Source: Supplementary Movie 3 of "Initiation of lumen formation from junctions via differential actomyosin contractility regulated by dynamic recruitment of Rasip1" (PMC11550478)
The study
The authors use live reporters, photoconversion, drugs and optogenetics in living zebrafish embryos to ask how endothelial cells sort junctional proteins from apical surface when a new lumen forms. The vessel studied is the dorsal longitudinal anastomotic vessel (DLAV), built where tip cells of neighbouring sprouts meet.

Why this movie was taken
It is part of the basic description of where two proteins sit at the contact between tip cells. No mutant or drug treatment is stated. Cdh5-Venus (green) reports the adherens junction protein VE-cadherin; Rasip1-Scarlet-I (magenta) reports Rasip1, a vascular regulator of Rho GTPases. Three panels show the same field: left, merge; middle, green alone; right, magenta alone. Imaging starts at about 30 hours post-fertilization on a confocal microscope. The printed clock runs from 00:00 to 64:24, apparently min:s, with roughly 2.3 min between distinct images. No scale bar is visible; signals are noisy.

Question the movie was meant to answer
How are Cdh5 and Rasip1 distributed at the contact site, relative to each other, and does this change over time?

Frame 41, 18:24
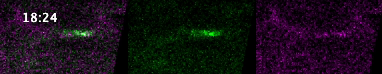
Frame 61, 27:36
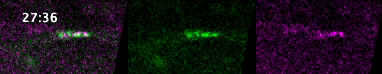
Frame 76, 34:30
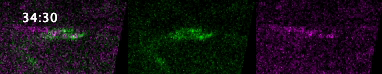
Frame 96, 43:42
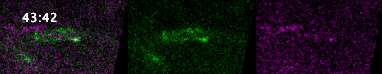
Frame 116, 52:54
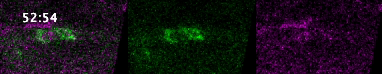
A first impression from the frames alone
Rasip1 almost disappears from the contact while Cdh5 persists, then returns in a different pattern. Seen: Rasip1 on the contact fades from 34:30 to a single weak focus at 43:42, while the Cdh5 strands keep their level and the dorsal Rasip1 band stays visible; a Rasip1 focus is back by 46:00 and a broader patch by 50:36. Inference: the early junctional pool and the later interior pool may be two recruitment phases with a gap between them, for example release from one binding partner before capture by another, or a pulse of Rap1 activity. A direct slide of Rasip1 from rim to centre would not need such a gap.

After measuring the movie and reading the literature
Rasip1 thins out as the contact opens
In one zebrafish vessel contact, the regulator Rasip1 is spread thinner as the contact widens into a ring, with most of its total signal still present, and it builds up later; its apparent near-disappearance rests on one noisy image.

What speaks against a firm conclusion comes first. The tests that would settle this, full z-stacks in several contacts, photoconverted Rasip1 and a Rap1 sensor, cannot be run on this material. The result is one contact, with one other for comparison.

When two tip cells meet, their contact starts as a compact patch of VE-cadherin (Cdh5) and Rasip1 and opens into a ring. The first reader saw Rasip1 nearly vanish at about 44 min and return, and proposed two recruitment phases with a gap.

The pixels support less. Rasip1 per area falls from 37.5 grey levels at 27-32 min to 20-23 at 34-53 min and recovers to 34. This trough is real. Meanwhile the contact grows from 427 to about 660 px. In 8 of 9 trough images the summed Rasip1 is only 9-27% below its peak, and equal to the earlier patch phase. A fixed-size region shows the same course, so it does not depend on the mask. Dilution would explain roughly 57-77% of the density fall (arithmetic); a modest true loss remains possible.

The near-disappearance is 1 image of 9, at 43:42. It is 2.3 SD below its neighbours with one background and 0.4 SD with another. The dorsal Rasip1 band and total Cdh5 persist, but a focus or noise effect in that image is not excluded.

The changed pattern is largely Cdh5 leaving the centre: its core/rim ratio falls from 2.2 to 1.7, while that of Rasip1 goes only from 2.5 to 2.0. This measure cannot tell a slide from a gap.

In Movie 15, 1 of 1 testable contact opens with falling density but without losing its total. Its density-area relation is weak (r = -0.18), so dilution is not shown to be general. Movies 18 and 11 could not test the point.

From 55:12 the total rises about 1.6-fold, 5 of 5 images above all 4 before. Its cause is untested. The area barely changes, so it is not simple concentration; tension-dependent recruitment, which the paper shows at established rings, is a candidate.

The paper's Fig. 1E is this movie but ends at 36:48, and thresholding hides intensity. It describes segregation and interior Rasip1, not the trough or late rise. Its finding that early and apical recruitment are largely independent of Heg1, Krit1 and Cdh5 weakens exchange between those partners. I commit to dilution with a late rise (about 70%) and to no demonstrated gap.

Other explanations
1. Two recruitment phases with a true gap (partner release and capture, or Rap1 pulse), about 8%. For: lowest value at 43:42 and a separate late rise. Against: 1 low image of 9, with neutral neighbours; no gap in Movie 15; recruitment to contact and apical compartment is largely independent of Heg1, Krit1 and Cdh5 in the paper. Missing tests: z-stacks, photoconversion of Rasip1, Rap1 sensor; none can be run here.
2. Contractility-dependent recruitment, about 15%, and possible cause of the late rise. For: the paper shows Rasip1 enriching and then depleting with constriction and Myosin at established rings and after RhoA activation (Figs 6, 8); in Movie 15 density is highest at the compact 420-595 s stage. Against: the late rise comes with little shrinkage (661 to 635 px). Myosin is not imaged here.
3. Focus or z-range change, about 7% for the trough, more plausible for the 43:42 image alone. Against: Cdh5 total and dorsal band hold. Not excluded without z-stacks.
4. Bleaching: rejected, the signal later rises.

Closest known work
Nearest: PMC11550478 (source, opened). Same contact, Rasip1 moves from colocalised patch to ring interior, then shuttles with tension. Left as new: the measured density trough and the late rise after 55:12, in one contact.
PMC11564304 (opened by keyword): Heg1-GFP intermittently enriched at constricting junctions in the same vessel; other protein, established rings.
PMC8380458 (opened by keyword): Rasip1 at apical membranes and junctions by antibody; no single-contact time course in the passages read.
PMC4733052 (opened by keyword): HEG1 and Rap1 binding needed for Rasip1 at forming junctions in cultured cells; no gap in the passages read.

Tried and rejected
First mask caught only the right half of the contact at 36:48-43:42 and exaggerated the dip. Background from randomly shifted masks included brighter tissue and put 43:42 at 3.6 grey levels, z = 0.9; local background gives 10.3 +/- 2.4. First Movie 15 mask lost the drifting contact after about 1100 s and gave a false loss (corrected). My earlier argument that a stronger Rasip1 core during the trough excludes a blank stage is withdrawn: core bias is similar before, during and after. My earlier statement that the total was within 22% in 8 of 9 images is corrected to 9-27% individually. Sensitivity: the same measure detects the initial recruitment (3.2k to 16.0k) and the late rise.

